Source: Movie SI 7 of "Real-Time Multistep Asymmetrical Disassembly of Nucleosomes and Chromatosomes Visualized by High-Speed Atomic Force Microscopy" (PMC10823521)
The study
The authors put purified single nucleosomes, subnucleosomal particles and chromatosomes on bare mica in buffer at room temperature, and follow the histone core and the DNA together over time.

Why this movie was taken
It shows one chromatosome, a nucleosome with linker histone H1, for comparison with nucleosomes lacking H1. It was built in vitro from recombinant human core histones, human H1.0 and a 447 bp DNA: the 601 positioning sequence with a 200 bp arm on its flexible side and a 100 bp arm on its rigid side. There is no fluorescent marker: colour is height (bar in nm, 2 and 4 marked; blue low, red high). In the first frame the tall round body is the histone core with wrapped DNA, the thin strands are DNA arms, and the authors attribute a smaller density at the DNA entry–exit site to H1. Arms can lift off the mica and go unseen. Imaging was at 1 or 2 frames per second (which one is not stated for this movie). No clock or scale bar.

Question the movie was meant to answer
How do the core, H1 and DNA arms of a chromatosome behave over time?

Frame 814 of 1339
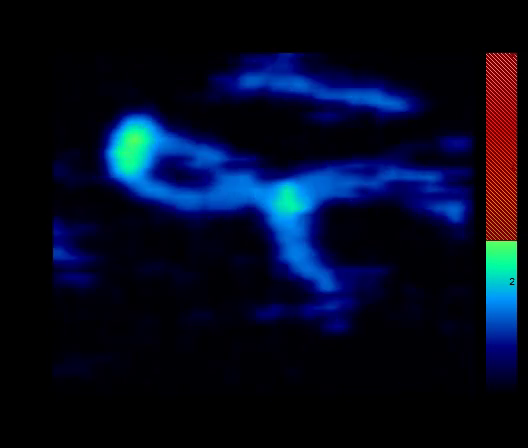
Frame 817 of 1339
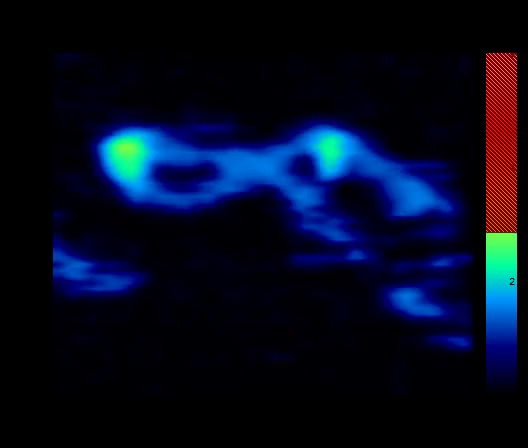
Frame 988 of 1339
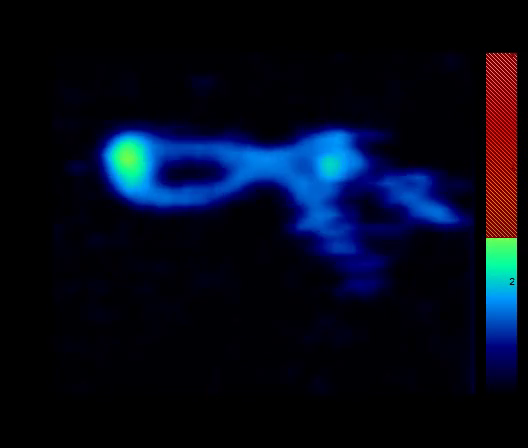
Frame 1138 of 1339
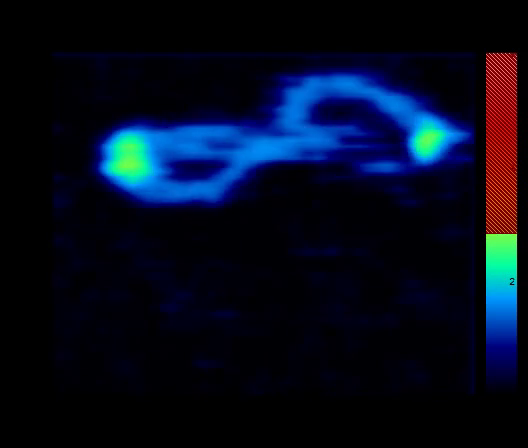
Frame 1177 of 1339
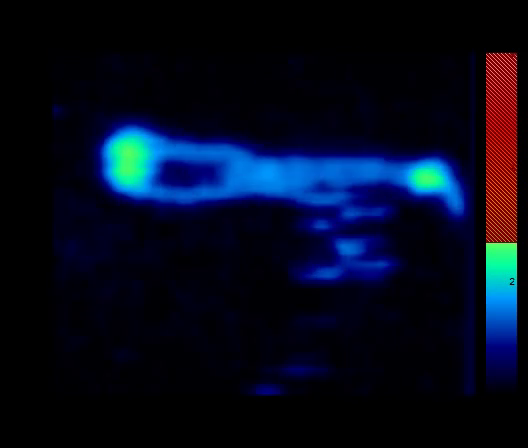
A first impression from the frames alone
A DNA-bound particle leaves the arm fork and moves far out along one arm. Seen: the density sits at the fork, stands beyond it on the long arm at 817, and is back at the fork in the next scan (note 14). It is off the fork again at 988–994, touches both arms at 1033, is on the long arm alone at 1071, and is far out by 1109–1138. DNA behind it lengthens while the tail ahead shortens. Established: H1 and H2A–H2B dimers bind DNA largely through charge. Inference: a protein loosens one duplex and slides or hops along the other. H1 is suggested because its attributed density started on this arm, but a displaced histone dimer or larger subparticle fits too.

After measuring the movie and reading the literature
Ejected histone piece slides along its DNA arm
In one molecule, a small protein lump that came off a nucleosome sat where its two DNA arms meet for over a minute, then moved along one arm almost to its end and stayed there, an event the authors already report as a histone dimer sliding away.

What could not be tested comes first: there is no protein label, no end-marked DNA and no change of tip force in this recording, so neither the identity of the particle nor the cause of its motion is settled. All numbers are from one molecule.

In this chromatosome movie the core opens into a loop, and a small particle sits where the two DNA arms cross. The first reader saw it leave the fork and travel out along one arm. The pixels confirm it. There are 269 unique scans, which fits one per second with the paper's time stamps. The particle stayed at the fork, 157 ± 8 px from the core, for 74 scans, apart from one scan at 817 when it stood 204 px away. It then moved out in steps of both signs and stayed 291 ± 7 px from the core in the last 38 scans.

The reader's refutation test was whether the distance from particle to arm end stays fixed. In hand-picked clean scans it was 176–218 px in 4 of 4 before departure and 37–90 px in 14 of 14 from frame 1102 on, while the total from core to arm end showed no trend (330–378 px). So the particle is displaced along the arm, about 35 nm if the figure's scale bar is 20 nm, which is inferred. Steady core height argues against a display or tip change.

An H2A–H2B dimer is the better reading. In 1 of 4 other movies opened, the H1-free hexasome, a particle leaves the core, settles near the fork and stands on one arm, so H1 is not needed. It was not seen in sampled frames of three others, one of which may be a miss. Three measurements go against a simple dimer story: the fork particle matches the early H1 density in height and signal, the lobe it came from lost about two thirds of its signal around frame 590, and my body signal shows no lasting drop when H1 is said to leave. Against H1, the particle mostly measures larger on the arm. Tip pushing was not excluded.

The paper reports the event: a heterodimer rebinds for about 10 s 'before sliding away along a DNA arm', and Figure 4A marks the particle at 115–267 s. The image of Figure SI 6D was not opened. Another HS-AFM study saw probable dimers dwelling on DNA beside an opened core. What is left is detail from one molecule: the brief excursion, the long dwell, the trace and the parked end state. The observation is real, the sliding is supported, the H1 suggestion is not established, and the main result is in print.

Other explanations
1. H1 rather than a dimer (about 20%). For: early H1 density (peak 2.24 ± 0.06 nm, excess 605 ± 106, 43 scans) matches the fork particle (2.24 ± 0.07 nm, 543 ± 116, 74 scans), and my crude body signal shows no lasting drop when the authors say H1 was ejected (3155 ± 455 before, 3771 ± 450 after). Against: on the arm the particle mostly measures larger (excess 764–1015 at 1030–1080 and from 1100 on, but 425 at 1080–1100); a like event occurs without H1 in 1 movie. 
2. Dimer plus H1, or another composite (about 12%): suits the larger lobe before frame 590; not testable by height. 
3. Protein delivered by the neighbouring DNA (about 3%): a bead on the intruding strand touches the lower arm at 535–583, but moves off with that strand while the fork particle is separately visible. 
4. DNA only paid out from the loop: rejected, tail shortens and the sum is kept. 
5. Tip pushing as a contributor to the motion: not tested and not excluded. Steps of both signs and 38 parked scans argue only against steady dragging. 
6. Drift, repeated frames, colour rescaling: rejected.

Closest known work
PMC10823521 (source, opened): same molecule, same event, named as a dimer gliding away. What is left over is only detail: a position trace, dwell times and one reversible excursion, in 1 molecule. 
PMC7881002 (opened, passages): HS-AFM of H2A.B and canonical nucleosomes; small particles, probably dimers, stay on detached DNA, on average 24.6 s for H2A.B and 4.4 s for canonical dimers. Differs: no H1, and no travel along an arm in the passages read. The particle here stays on DNA about 150 s, in different imaging conditions, so the times are not a fair comparison. 
PMC10511241 (opened, passages): HS-AFM tracking of whole CENP-A and H3 nucleosomes, also with H1.5; not ejected dimers in the passages read. 
Searches for H1 or dimers diffusing along DNA gave no closer match among returned titles and openings; those papers were not opened.

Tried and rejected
Automatic tail segmentation gave no usable tail in most scans because arms and particle merge in the mask; replaced by least-cost paths to hand-picked tips in 24 scans, which is not blind. Particle height as an identity test: rejected, since it changes from 2.2 to 2.8 nm while one particle is followed. Total body volume as a test of H1 loss: inconclusive, scatter 300–450 on means near 3500. Diffusion constant: not reported, too few steps and an inferred scale. Arm tracing in the hexasome movie: not done.

